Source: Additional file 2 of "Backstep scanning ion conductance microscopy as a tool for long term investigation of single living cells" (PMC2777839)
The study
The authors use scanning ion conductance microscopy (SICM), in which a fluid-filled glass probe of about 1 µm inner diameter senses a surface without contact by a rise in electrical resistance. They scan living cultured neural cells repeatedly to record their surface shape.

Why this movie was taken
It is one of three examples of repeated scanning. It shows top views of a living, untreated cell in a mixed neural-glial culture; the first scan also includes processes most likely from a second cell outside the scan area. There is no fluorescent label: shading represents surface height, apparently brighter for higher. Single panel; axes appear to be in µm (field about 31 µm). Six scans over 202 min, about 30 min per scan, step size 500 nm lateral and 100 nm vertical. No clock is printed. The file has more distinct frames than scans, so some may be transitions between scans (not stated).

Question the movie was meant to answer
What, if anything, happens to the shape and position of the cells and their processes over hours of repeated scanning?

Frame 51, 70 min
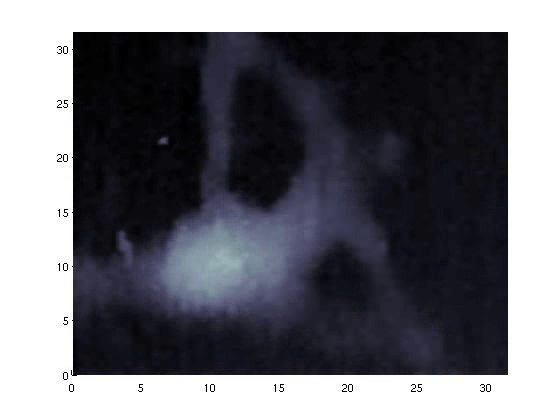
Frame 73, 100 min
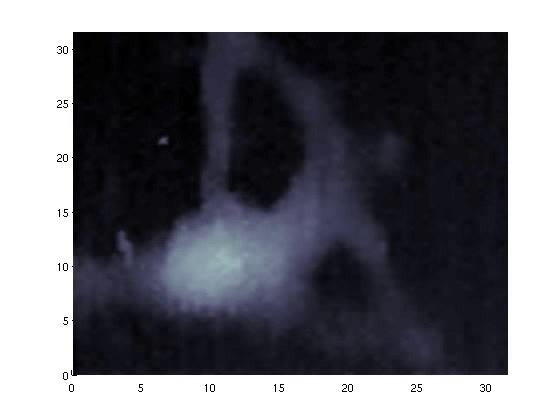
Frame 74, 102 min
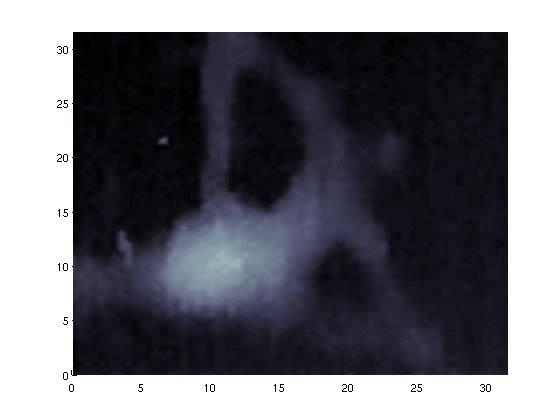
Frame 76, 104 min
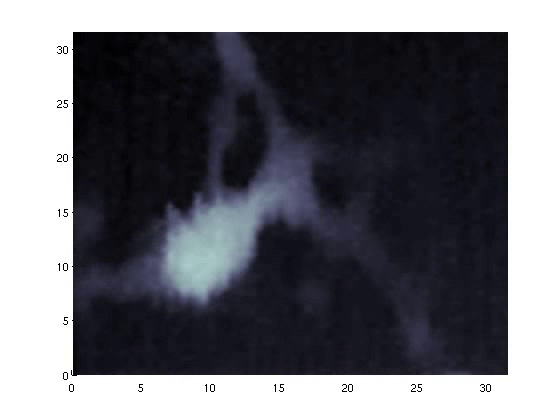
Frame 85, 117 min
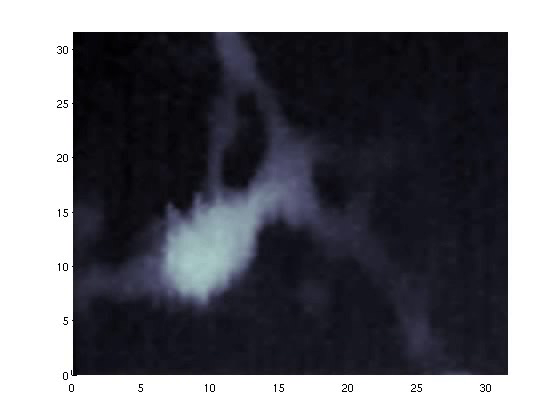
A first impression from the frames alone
Cell-bounded window opens, shrinks from both ends and closes. Seen: a loop about 12 µm long in map 3 shortens to about 9 and 3 µm, and is absent in map 6. The soma/arm fills its near end while the join of the two strands advances from the far end; the thin limb also fades. Drift alone cannot close a loop. Inference: adhesive zipping at the far fork, lamellar filling at the near end, and withdrawal of the thin limb may all contribute. Zipping of neighbouring axons is known in culture, but a small window closing from both ends against a soma is not explained by the background.

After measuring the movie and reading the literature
Gap closes as two nerve-culture cells draw together
In one pair of cultured cells, a gap framed by two branches and a cell body shrank over about two hours and disappeared while the cell body and the branch fork came together and the thinner branch faded, a rearrangement whose main parts the original authors already described.

What cannot be tested comes first. There is one gap, in one cell pair, with six scans and no marker. The gap is measurable in three scans, so its ends can be followed over two intervals. The cause of closure is therefore inferred.

What is seen is clear. In map 3 the soma, its new arm and a thinner process of a second cell enclose bare dish. The enclosed area falls from 48.7 um2 to 14-20, then 2-3, then none at any threshold. A simple probe model says a 0.5 x 1 um hole would still have been visible. Drift cannot close a hole. The gap did not open in map 3, though; a faintly bounded version is already present in map 2.

At the near end, my first reading was wrong. I had attributed nearly all the advance to soma movement. Excluding the arm, the soma centre moves 3.0-3.5 um and its rear edge 1.3-2.6 um, while the gap's near edge moves 4.4 um. In the first interval the rear hardly moves. So the soma front swells forward as well as translocating, and the reader's suggestion of filling there gains support.

At the far end, zipping would run a fork along processes that stay put. Refitting the stalk's height profile without the fork itself gives shifts of 3.4-3.5, 3.9-4.3 and 2.6-2.9 um, as large as the fork's own movement where that is measurable. Thickening in place fits worse in the two intervals where it was tested. This favours the second cell's process entering the field bodily, but the first interval uses about 1 um of profile, and a process lifting off the dish could look similar. The stalk in map 4 equals its two limbs together, which permits zipping but also fits any branch point. About 30% less material is present than in the limbs one scan earlier, a weaker deficit than I first reported. The thin limb shrinks after map 3, yet was no thicker in map 2 than in map 4, so its fading is not steady.

The source paper already reports the advancing branch root, shifting soma, vanishing thin process and the two cells' opposite movement, and plots every map in Fig. 3. It does not measure the gap, and a faint limb and hole persist at 161 min. Closed loops collapsing by zipping are known in axon networks, at faster speeds. Neither other movie repeats the event. This is one ordinary, largely described rearrangement, measured more closely.

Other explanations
(1) Adhesive zipping at the far fork as main mechanism: 0.2. For: in map 4 the stalk equals limb plus arm and exceeds the arm alone at all three common backgrounds (at 0.5 um: 3.5-3.8 versus 3.0-3.5 um2; arm 1.5); no free limb end is seen; the reader's refuting result is not met. Against: an ordinary branch gives the same sum; the stalk profile moves with the fork; map 3 limb sum 5.0-5.4 um2 exceeds map 4 stalk 3.5-3.8 by about 30% (25-35% over backgrounds), weaker than the near 45% implied in my first submission. (2) Thin-limb withdrawal as sole cause: 0.1. For: limb cross-section falls about 2.5 -> 1.5-2.0 -> 1.0 um2 (common background 0.5 um) and the paper says it vanished. Against: fork-soma distance already halves while the limb persists, and the limb was no thicker in map 2 (1.3-2.5) than in map 4 (1.4-2.3), so the fade is not monotonic. (3) Soma/arm filling as sole cause: 0.07. It supplies perhaps a quarter to over half of the near-end advance and probably much of the narrowing, but cannot bring the far fork down. (4) Drift or resolution artefact for closure: 0.03; length does not change with drift. Absolute motion of either end remains drift-dependent, since region offsets disagree (+0.2 to +2.1 um).

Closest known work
PMC2777839 (opened, source): same data and same main events; left as new is only the gap measurement and the split of near-end advance. PMC5478281 (opened, passages): nearest independent paper; axon zippers in culture, including collapse of triangular loops with all vertices advancing. Same: a closed loop disappears as junctions converge. Differs: axon-only networks, vertex speeds 0.3-2 um/min versus an interval average of about 0.06-0.09 um/min here, no soma as a side. PMC11790904 (opened, passages): leading-process extension triggers somal translocation, uses SICM for stiffness; no loop. Not opened (search openings only): PMC4699001, axon zippering; PMC7642122, leading-process branching and nucleokinesis; PMC3240471 and PMC3911915, branch competition.

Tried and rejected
My first claim that the near end keeps a nearly fixed distance from the soma: withdrawn, since the centroid at heights above 3 um included the growing arm. My first claim that map 3 limbs (7.4-8.3 um2) exceed their own stalk: withdrawn, since with a common background of 0.5 um they match (5.0-5.4 versus 5.2). Drift correction by correlating low-relief regions: offsets disagreed, none applied. Neighbouring right-hand window as an open control: outlines depend on threshold near background, weak support only. Ridge shift including the fork dip: replaced by the refit. Literature searches found no soma-bounded loop closure, a limited search.

